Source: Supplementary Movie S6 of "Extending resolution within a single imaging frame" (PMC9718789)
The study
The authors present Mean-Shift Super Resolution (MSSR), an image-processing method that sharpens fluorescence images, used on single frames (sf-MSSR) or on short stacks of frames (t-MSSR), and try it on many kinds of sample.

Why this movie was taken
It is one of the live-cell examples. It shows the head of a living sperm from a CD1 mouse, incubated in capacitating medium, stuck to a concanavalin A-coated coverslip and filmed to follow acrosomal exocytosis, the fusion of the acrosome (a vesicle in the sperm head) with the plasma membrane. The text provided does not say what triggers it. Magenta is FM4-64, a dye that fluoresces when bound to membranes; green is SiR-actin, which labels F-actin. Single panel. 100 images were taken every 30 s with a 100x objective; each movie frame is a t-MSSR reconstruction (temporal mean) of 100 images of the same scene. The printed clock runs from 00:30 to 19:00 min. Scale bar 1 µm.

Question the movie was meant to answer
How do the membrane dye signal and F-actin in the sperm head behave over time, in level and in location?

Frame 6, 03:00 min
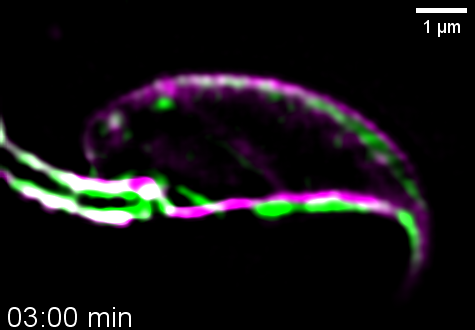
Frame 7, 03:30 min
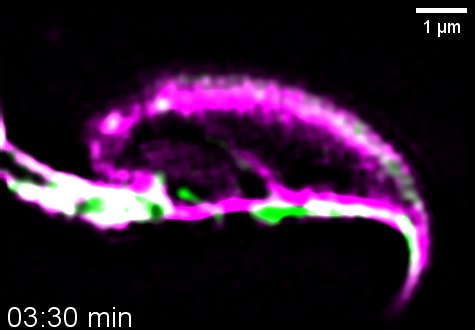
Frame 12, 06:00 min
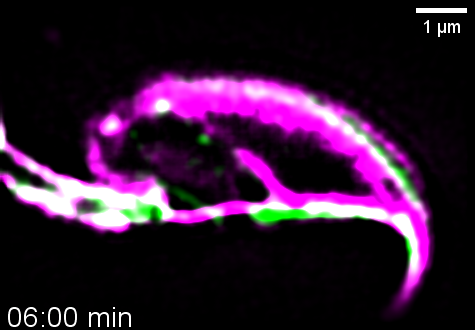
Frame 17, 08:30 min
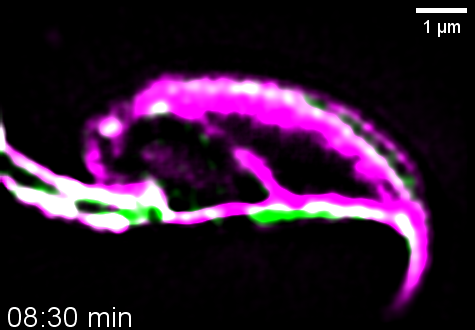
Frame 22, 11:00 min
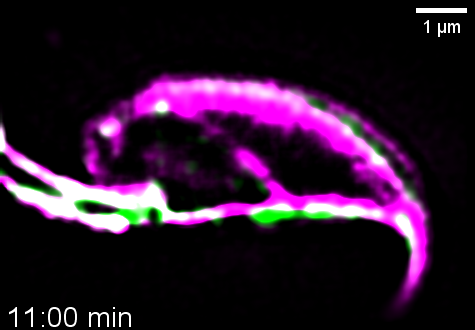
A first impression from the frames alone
F-actin builds up through the dye rise and is lost only later. Seen: SiR-actin over the acrosome goes from patches to a layer, keeps rising after the 03:30 dye jump, peaks at roughly 05:00 to 08:00, then falls to a dim layer by 16:00. Near the hook the sharp strand is already present at 05:00, before the dye band deepens at 05:30 to 06:00. Established: barrier models predict depolymerisation before fusion [PMC6747110]. Inference: new filaments may help expand or stabilise pores, or assemble because the membrane was exposed; small clearings at pores could be hidden. Rivals: better SiR-actin entry once membranes open, dye bleed-through, or a focus change. Bleed-through is weakened because the strongest dye on the inner side of the band shows little actin signal.

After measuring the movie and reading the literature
Sperm actin signal peaks after acrosome opens
In the one mouse sperm filmed, the actin-dye signal over the acrosome was already rising before the membrane-dye jump, peaked two to six minutes after it, and then fell by half or more, but whether new actin filaments formed was not tested.

All of this rests on one sperm. No second cell, single-dye control, other actin probe or inhibitor is available, so why the signal changes is untested.

The acrosome is covered by a thin actin layer, often pictured as a barrier that must come apart before the acrosome fuses with the plasma membrane (PMC6747110). The first reader noticed that actin signal seems to grow through the membrane-dye rise and fade only later. That is what the pixels show.

I straightened the convex edge of the head and followed both dyes along it. Between 02:00 and 03:00 the actin layer brightened 1.4 to 2.1 fold, in nine of nine segments, while the membrane dye there stayed flat. At 03:30 the membrane dye jumped. Actin then rose a further 1.3 to 1.8 fold, peaking at the hook near 05:30, mid-arc at 07:30 and over most of the shoulder near 09:00. By the end it had lost 49 to 66% of its peak. The tail ended at its 03:30 level, with a dip at 05:30 and partial clipping.

Leakage of membrane dye is not the main cause: an internal bar that brightened from 20 to 250 in membrane dye gained almost nothing in the actin channel, and the shoulder's actin did not rise at the jump.

Several measurements count against a simple reading. Between 03:00 and 03:30 the cell moved 3 pixels, the actin profile doubled in width at the shoulder, and a coverslip speck changed shape; that step should not be read as biology. The rise also includes the ventral edge, the hook shaft and, slightly, the tail. The ventral edge later loses 30%, so bleaching may contribute to the fall. The apparent hook-to-shoulder order is not clear in the single-frame version, Movie S4.

What the rise means cannot be settled. In pancreatic cells actin polymerises on granules seconds after fusion (PMC3388092). Here, though, the actin dye was in the bath, and opened membranes may let it reach actin it could not label before. The early rise argues for assembly; the later one is undecided. An averaged layer also cannot exclude tiny clearings at pores.

The source paper's panels (Fig. 9b, S33, S34) show the brightening and dimming, but its text says only that F-actin has different dynamics and plots nothing over time. Its panel clock runs about one frame later than the movie's. Five other movies opened are of the same sperm. The closest sperm study, Romarowski 2018, could not be opened and may already report part of this. What remains new is modest: in one cell, actin signal over the acrosome rose across the dye jump instead of falling before it.

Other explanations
1. Better SiR-actin access once membranes open (about 0.35 for most of the post-jump rise). For: big step at the jump at hook, hook shaft and chord; probe in the bath at 100 nM. Against: about 70 min prior loading; rise already at f4-6; does not explain the fall.
2. FM4-64 bleed-through (under 0.05). Against: internal bar magenta 20 to 118 to 250 while green stays 9, 10, 13; shoulder green does not rise when its magenta doubles; late green halves while magenta falls about 13-22%. For: mid and hook do step at f7 with magenta.
3. Focus, illumination depth or head shape (about 0.2 for a substantial share). For: steps at f2-3 and f6-7, broadened profile, TIRF listed for this experiment, speck not perfectly constant. Against for f7-29: no matching rise in tail or speck peak.
4. Photobleaching for the fall (about 0.15 as sole cause). For: chord falls 30%, hook shaft falls by two thirds. Against: tail 75 at f7 and 76 at f38; neck spot stays bright; both partly clipped.
5. A different, sub-acrosomal pool revealed as overlying membranes leave (about 0.3, overlaps 1). For: green peak lies 0.1-0.2 µm further inward late, part of it cell drift.

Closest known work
Nearest opened: PMC3388092, pancreatic acinar cells with Lifeact-EGFP: F-actin coats form by new polymerisation about 7 s after granule fusion, time constant about 28 s. Same: actin signal rises after fusion. Differs: cell type, seconds not minutes, content marker and latrunculin test. Left as new: a rise spanning the dye jump in a sperm head, one cell.
PMC11560130 (opened): same dyes and preparation, over time through spontaneous exocytosis, but the midpiece.
PMC6747110 (opened): network model; F-actin forms in capacitation, then depolymerises and the acrosome reaction can occur. The abstract says it 'disappears during the exocytosis', so a loss during or after opening is not wholly at odds with it.
PMC9142561 (opened): actin polymerisation in capacitation promotes the reaction; no live head kinetics in the passages read. PMC13334231 (opened): biochemical actin-binding fall. PMC10707520 (opened, find returned references only; abstract: F-actin dispersed before the reaction). PMC4686765, PMC4359923 (abstracts only): actin recruited to fused vesicles elsewhere.
NOT OPENED, and the most important: Romarowski et al. 2018 J Cell Sci (title seen; tried id not in the open collection). From memory only: some head F-actin is lost before exocytosis, some persists or is lost afterwards. It may already contain the late loss, or the rise.

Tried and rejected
Bleed-through, with internal bar and shoulder at f7. Repeated frames. The f6-7 green step as biology: dropped, since position, profile width and speck change with it. Global bleaching or focus as sole cause after f7: unlikely, not excluded. S4, S5, S7 as replicates: same cell. A hook-to-shoulder wave: not reproduced in S4. Nuclear interior (too dim) and neck spot (clipped) as controls.

